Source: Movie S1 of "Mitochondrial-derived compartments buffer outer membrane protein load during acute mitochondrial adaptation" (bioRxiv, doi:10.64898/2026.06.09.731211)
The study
The authors change the carbon supply or salt conditions of budding yeast (Saccharomyces cerevisiae) and ask how the mitochondrial outer membrane responds. Their interest is in mitochondrial-derived compartments (MDCs), known from earlier work and scored in still images as Tom70-enriched domains that lack Tim50.

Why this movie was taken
It is part of the basic description of glucose restriction. Live wild-type cells express Tom70-GFP (green, outer mitochondrial membrane) and Tim50-mCherry (magenta, inner membrane); overlap looks white. Cells were held in a concanavalin A-coated flow chamber at 30°C, and the medium was exchanged for low-glucose medium. The movie legend says YPA (rich medium without added glucose), whereas the methods say synthetic medium with 0.02% glucose, so the exact medium is uncertain. Zeiss LSM880 Airyscan, single merged panel, printed clock 0.0 to 60.0 min, 361 frames (about 10 s apart if evenly spaced). How time zero relates to the medium exchange is not stated. No scale bar is seen in the frames checked.

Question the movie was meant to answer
Do the distributions of the outer- and inner-membrane markers change during an hour of glucose restriction, and if so how, when and where?

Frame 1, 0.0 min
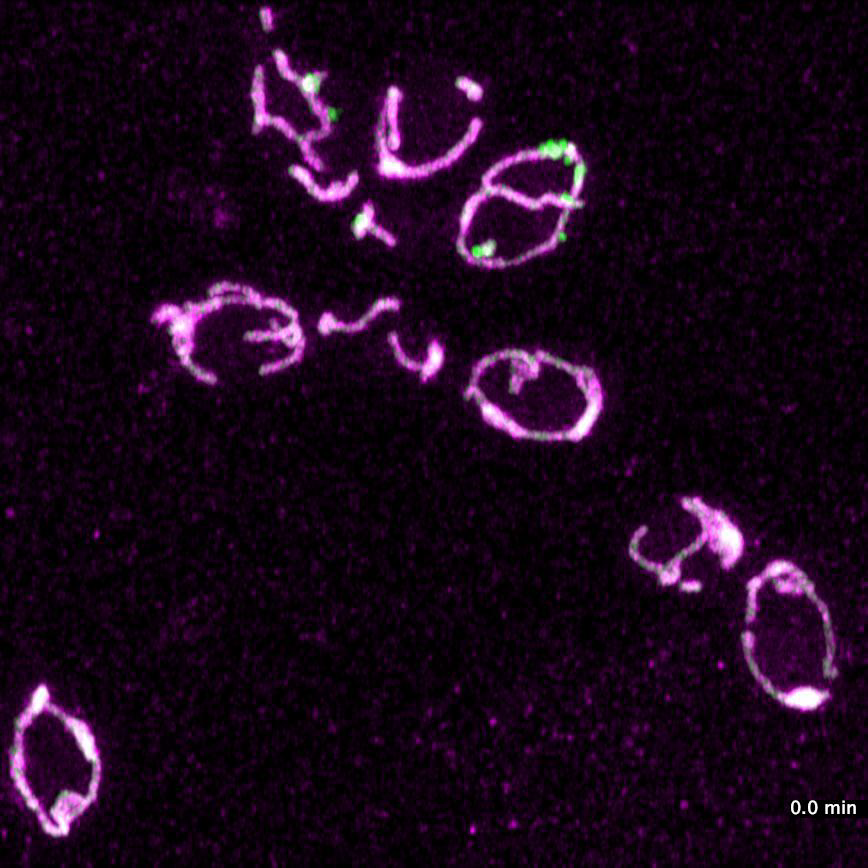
Budding yeast keep their mitochondria as a tubular network beneath the plasma membrane, continually remodelled by fusion, fission and transport along actin. Tom70, an outer-membrane receptor, hands precursors, including those of metabolite carriers, to the TOM import pore; Tim50, in the inner membrane, receives presequence proteins for TIM23. Because the two membranes lie closer together than light can resolve, the markers should coincide along a normal tubule. In other work, cells under certain metabolic stresses, such as amino acid excess, sort Tom70 and other outer-membrane cargo into MDCs that exclude Tim50. Glucose restriction removes yeast's preferred fermentable carbon and relieves repression of respiratory genes; the movie asks whether the outer membrane also reorganises.

At clock zero, most cells have intact cortical tubules, seen as rings and arcs, carrying both markers along their length, so the membranes are largely in register. One cell already differs: its network bears several Tom70-rich, Tim50-poor puncta, clustered at one end and scattered elsewhere, and a few more sit on neighbouring mitochondria. These fit the MDC criterion, although one image cannot show their structure. They may predate the switch, perhaps reflecting cell age or handling, or be an early response, since its timing is unknown. The population therefore starts out mixed, and new domains must be judged cell by cell.

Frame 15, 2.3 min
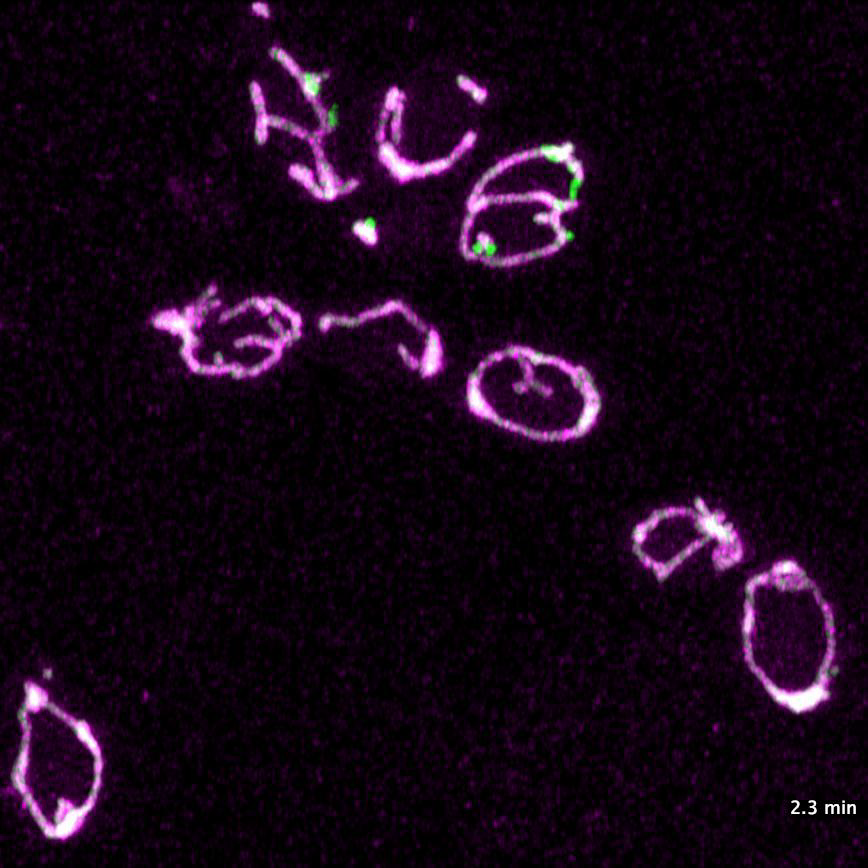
The mitochondrial networks keep remodelling while the outer membrane's sorting pattern stays largely as it was. In the domain-rich cell, the tubule crossing the interior comes loose at one end within about 20 s and shortens. A branch then extends from the opposite side, and by 2.0 min a tubule spans the cell again. The cortical tubule also opens and closes nearby, and in a neighbouring cell two separate pieces become continuous by 1.2 min. Dnm1-driven fission and Fzo1/Mgm1-driven fusion probably underlie this, although tubules leaving the focal plane could mimic breaks and joins. Both markers run through the new connections, as expected if both membranes fused.

The Tom70-rich, Tim50-poor domains persist through this turnover, shifting and regrouping but staying on or beside tubules; one sits at a free tubule tip before the gap closes. They therefore look like stable, mitochondrion-associated structures rather than momentary fluctuations. Cells without them gain no clear new ones, so there is no evident population-wide response yet.

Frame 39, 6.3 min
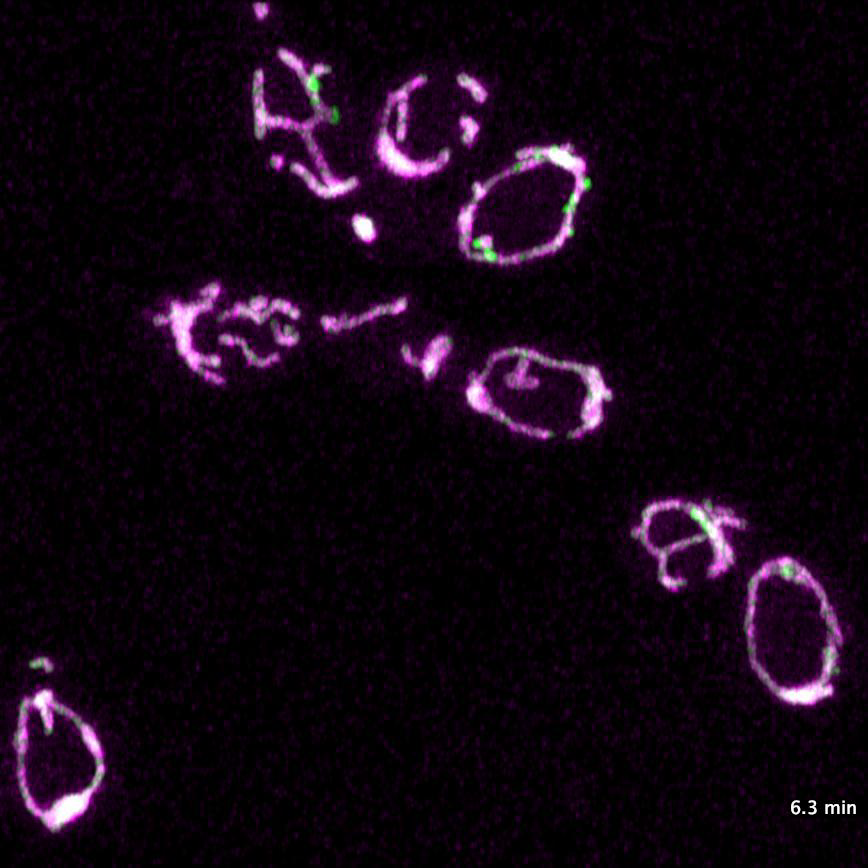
The outer membrane may now be starting to sort Tom70 in cells that lacked domains. In the small cell with a branched network, a Tom70-rich, Tim50-poor patch emerges at a tubule junction by about 4 min and is still there at 6.3 min; its larger neighbour gains a fainter spot at one pole by the end. These could be early MDCs, but domains rotating into focus would look similar, so persistence is the test.

In the domain-rich cell, the crossing tubule disappears from view around 4 min while the cortical ring reopens and closes. Its polar Tom70 cluster shrinks and separate puncta become spaced along the flank, probably by movement along or with the tubule, though some may have left focus. A nearby mitochondrial fragment shows its Tom70-rich cap only intermittently, hidden at 3.0 min, faintly visible at 4.7 and 5.5 and hidden again by 6.0, as expected if the fragment is turning.

Networks elsewhere break up more than they join: one arc stays split from 3.0 min, and another network becomes discontinuous. Fission may be gaining, although both markers remain together on most pieces.

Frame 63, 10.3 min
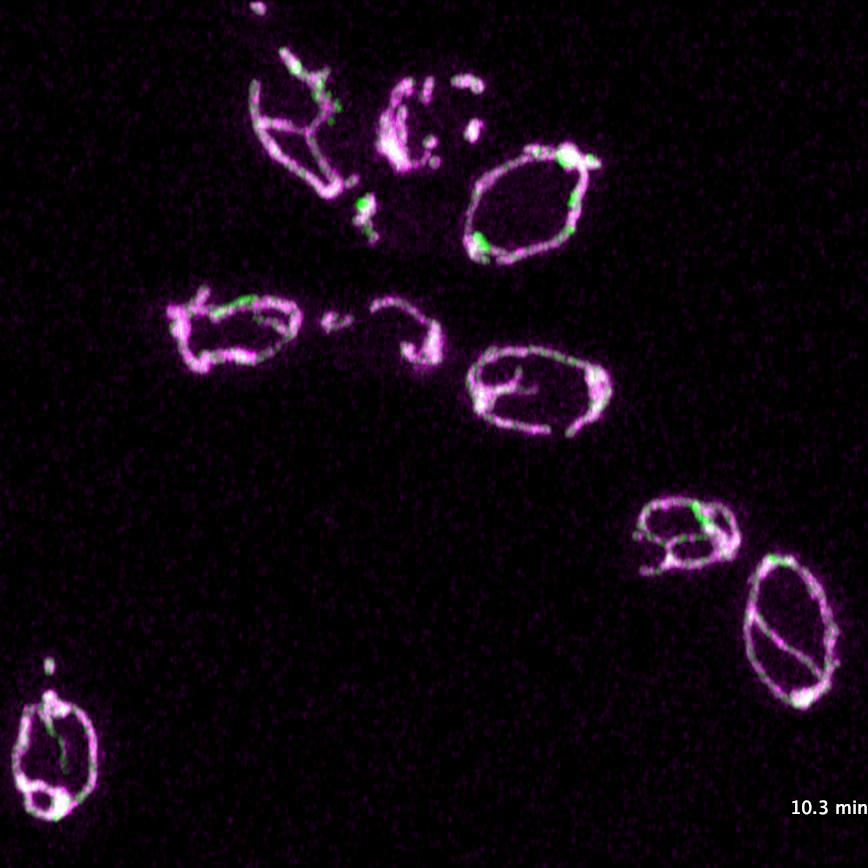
Outer-membrane sorting of Tom70 now looks more like a real, spreading response, although still in only some cells. The small cell's junctional patch and its larger neighbour's polar spot both persist to 10.3 min, so brief focus drift is a poorer explanation. A third cell gains a Tom70-rich, Tim50-poor stretch along one tubule from about 8.3 min, and it lengthens by the end. Each site stands out from other tubules in its own cell, which gradual Tim50 bleaching would not produce. In the lower-left cell, a thin internal strand carries relatively little Tim50 from 7.7 min, perhaps a Tom70-enriched extension, though weak signal limits this reading.

In the domain-rich cell, puncta at one pole gather into a compact domain, probably by clustering or merging. The small fragment's Tom70-rich cap keeps appearing and vanishing over tens of seconds, clear at 7.0 and again at 10.0 min, so rotation or focus explains its absences better than loss.

Fission is not clearly gaining, as I suggested: the third cell's broken network becomes a near-continuous loop, and two neighbouring pieces join by 7.7 min, then separate by 10.3. Only the upper-central cell's arc clearly fragments further.

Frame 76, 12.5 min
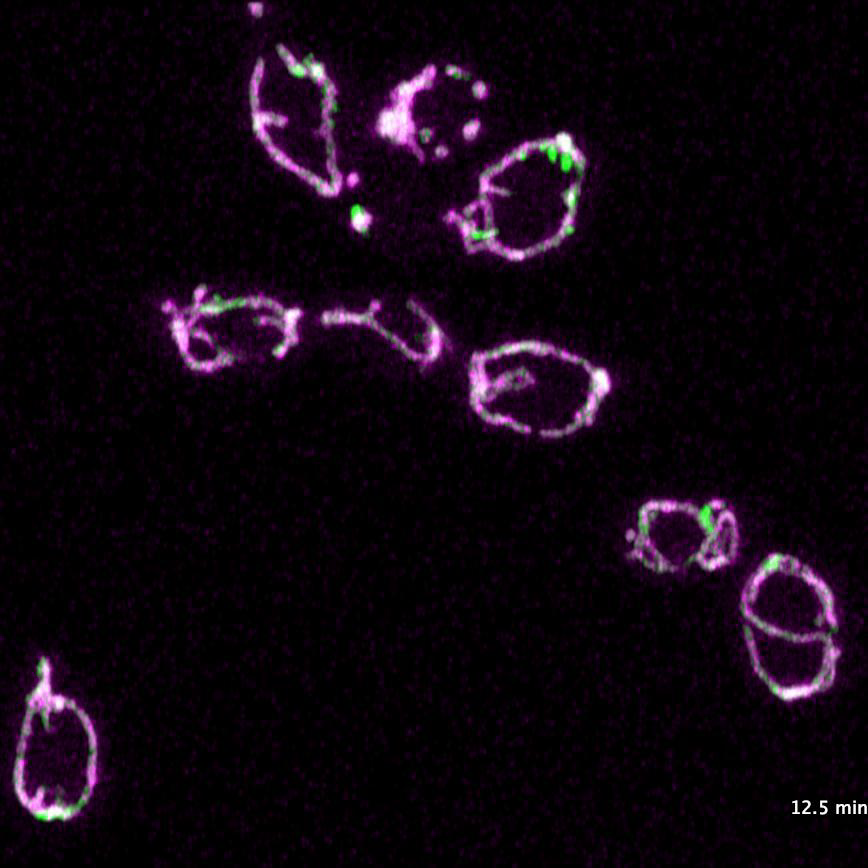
Outer-membrane sorting of Tom70 is being maintained more than expanded, while the tubules beneath it are rebuilt. In the domain-rich cell, the compact polar domain separates into adjacent puncta by 12.5 min, so its earlier gathering looks more like clustering than the merging I also suggested. At the opposite pole, a Tom70-rich, Tim50-poor domain elongates and persists as surrounding tubules become a small branched network, implying that domain identity survives local remodelling. The small cell's patch also persists, as does its neighbour's polar spot while the crossing tubule swings around.

The lower-left cell's thin strand is largely gone by 10.7 min, weakening its reading as a stable extension, but Tom70-enriched patches recur at that cell's far pole, a possible new site.

Fusion probably makes the two neighbouring pieces continuous by about 11.3 min, and they stay so. The ringed cell just beyond them reconnects its upper arc without acquiring a clear domain, so remodelling alone does not appear sufficient for this sorting.

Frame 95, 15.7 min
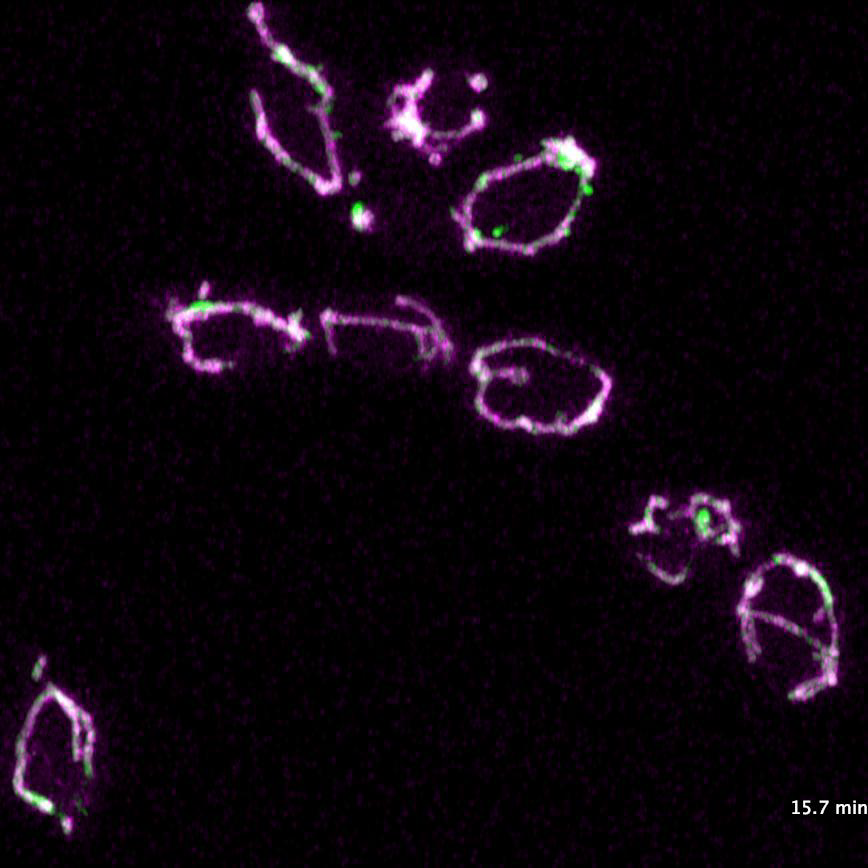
The outer membrane's Tom70-rich sites persist, and some change shape while the network around them is rebuilt. In the domain-rich cell, the small branched network at one pole resolves into a simple ring by 13.0 min. Its Tom70-rich, Tim50-poor domain stays behind, shortens to a punctum and by 13.5 min lies just inside the ring, touching it again at 14.0 min. It may be tethered out of focus; release is not shown. At the other pole, both-marker mitochondria crowd around the clustered puncta.

The third cell's long Tom70-rich stretch contracts into a shorter patch by 14.7 min, perhaps cargo condensing into a domain, though tilting could foreshorten it. The small cell's patch persists, now encircled by tubule. Its larger neighbour gains a Tom70-rich stretch along one flank from 14.7 min, either a new site or the polar one relocated.

In the upper-central cell, pieces rejoin into an arc, so its fragmentation was not progressive.

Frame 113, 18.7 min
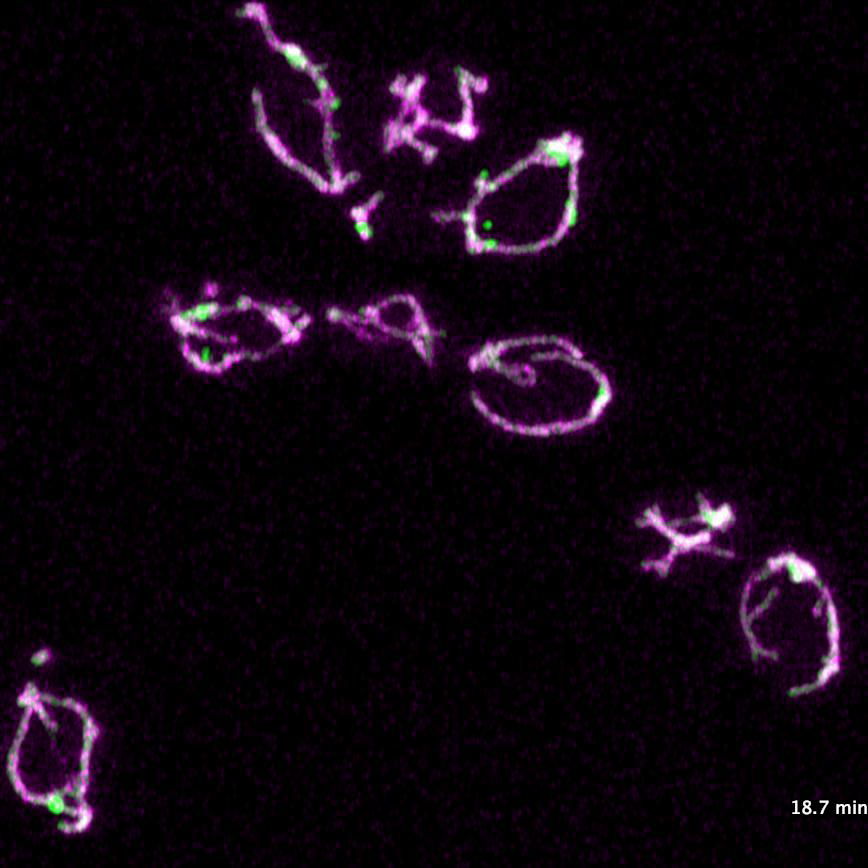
The outer membrane's sorting of Tom70 reaches another cell: the ringed cell, which had lacked a clear domain, shows a Tom70-rich, Tim50-poor patch at its far pole from 16.7 min, and it persists to 18.7 min beside tubules carrying both markers. This is probably a new site, although one rotating into focus remains possible.

In the domain-rich cell, domains leave and rejoin the ring. The inner punctum returns to it around 17 min and then lies inside again. A second punctum sits just outside the ring from about 15.8 min, touches it near 16.5, lies off it again from 17.0 and is back by about 18.5. Repeated return to nearby stretches of tubule favours tethering over release.

Elsewhere, extended sites change shape. The flank stretch in the small cell's larger neighbour shifts to the pole by about 17 min and rounds up there while the crossing tubule comes loose, favouring relocation over a separate new site. The lower-left cell's polar patches resolve into one punctum, perhaps cargo condensing into a domain. The third cell's patch lengthens again by about 16.5 min before shortening, so tilting or stretching contributes there, and a second small site appears across that cell from 18.3 min. The small cell's patch becomes less distinct by 18.7 min as tubules rearrange over it, so loss cannot be separated from overlap.

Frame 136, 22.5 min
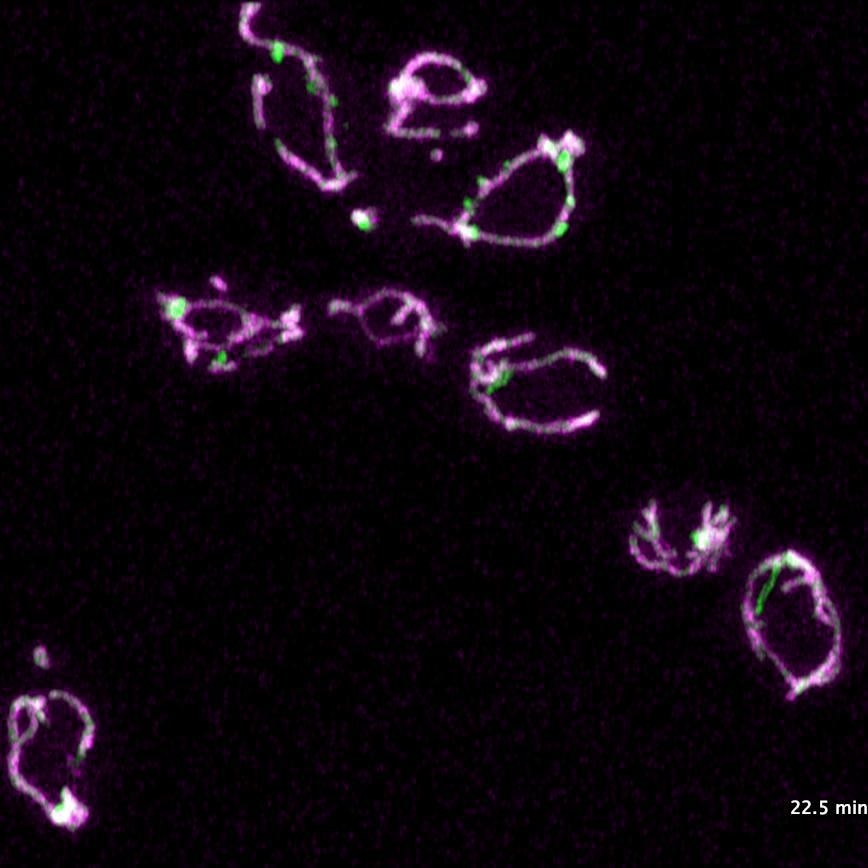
The outer membrane now makes a different shape. In the small cell's larger neighbour, the polar Tom70-rich site spreads along the cortex from about 21.0 min, and by 21.7 it lies inside the cortex as a thin Tom70-rich, Tim50-poor strand running inward from the pole, about twice as long as the patch and roughly a third of the cell's length. It lies beside, not in place of, an inner tubule carrying both markers, and persists to 22.5 min as the polar patch fades. The patch has therefore probably been drawn out into the strand, perhaps by pulling or adhesion, though a changed viewing angle could contribute.

The ringed cell's domain travels. It shifts along the upper arc by 20.0 min, lies on an inner tubule at 21.5 and reaches the opposite pole by 21.8–22.0 as a short thin rod, while the ring opens behind it. Crossing most of the cell in well under a minute fits carriage with a swinging tubule better than a new site forming.

The third cell's stretch rounds up at its pole, again suggesting cargo condensation, and its second small site persists. The small cell's patch re-emerges from 20.7 min, making overlap likelier than loss earlier. The domain-rich cell's inner punctum is no longer distinct by 20.0 min, probably back on the ring.

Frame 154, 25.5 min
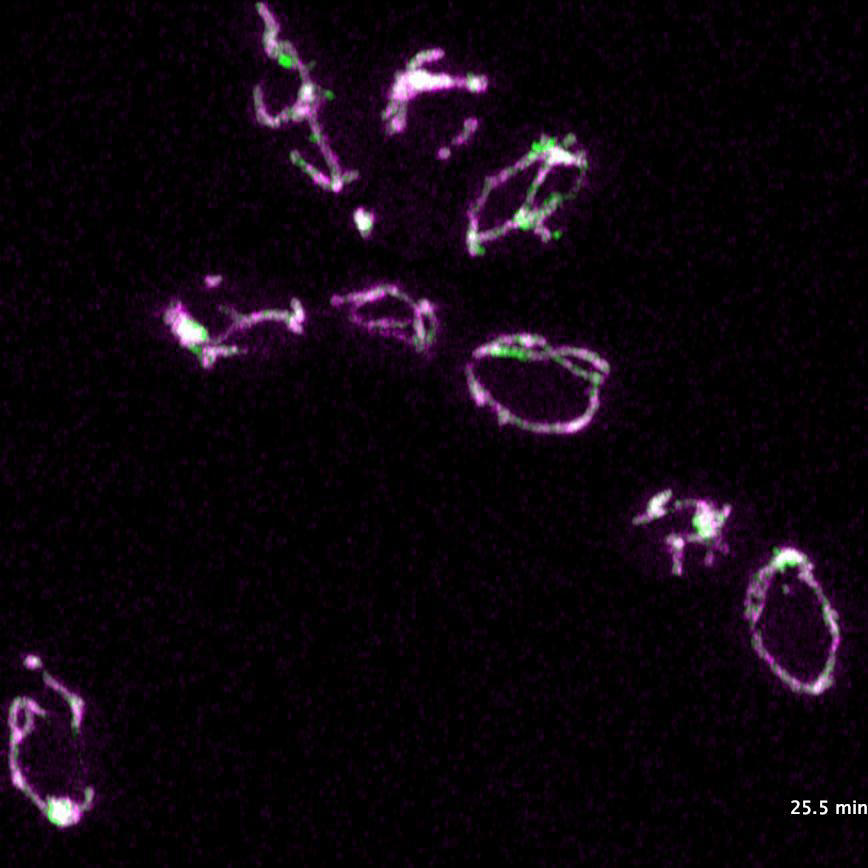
The outer membrane's Tom70-rich domains are now flexible and quick to change shape. In the small cell's larger neighbour, the inward strand looks short and kinked at 23.0 min, is long again at 23.5, curls near the pole at 24.0 and appears as a separate short rod at 24.5. By 25.5 min only small polar spots remain. Retraction, swinging through the focal plane, or both would fit, so neither detachment nor loss is shown.

The ringed cell's short Tom70-rich, Tim50-poor rod is just as mobile. It swings beside the near pole until about 23.2 min, points inward by 23.5, lies along the upper arc by 24.7, hangs back across the near pole at 25.3 and is on the arc again at 25.5. Its visible length changes little, so a flexible rod being turned fits better than one growing out. The ring closes at the far pole only briefly near 25.5 min. Strands in two cells suggest a recurring domain shape, probably outer membrane still attached to a tubule.

In the domain-rich cell, puncta regroup along one flank and then lie on a newly visible crossing tubule; one sits just off the network, perhaps tethered. The small cell's domain and the third cell's polar domain persist.

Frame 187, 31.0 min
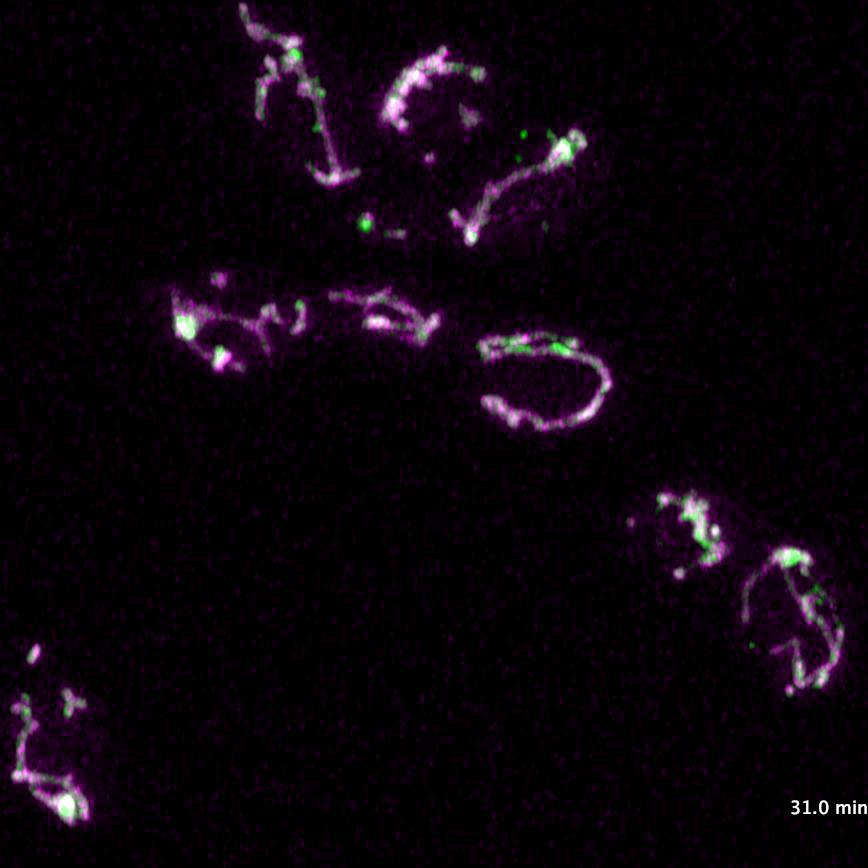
Outer-membrane Tom70 domains keep moving with the tubules, while some now sit where no inner membrane is visible. In the domain-rich cell, Tom70-rich, Tim50-poor puncta line up along the crossing tubule by 28.3 min and gather at its cortical junction by 29.2–30.0. By 31.0 the junction, its tubules and the domain have vanished together, leaving one tubule from pole to pole; retraction or movement out of focus is likelier than selective Tom70 loss. A few Tom70 puncta remain off this tubule, perhaps detached, or tethered to mitochondria outside the plane.

In the small cell's larger neighbour, a Tom70-rich strand again reaches inward from the pole at 27.3–28.2 min and then shortens, so such strands come and go. In the ringed cell, the strand stays along the upper arc and resolves into two or more segments by 30.0, before the ring opens at the near pole. The isolated fragment becomes mostly Tom70-rich by 31.0, with a both-marker piece nearby: domain and mitochondrion may be separating, though rotation could contribute.

The small and third cells keep their domains as their networks rearrange. The lower-left cell's network breaks into pieces from about 29 min, but its polar domain stays in place, so local breakage does not disperse it.

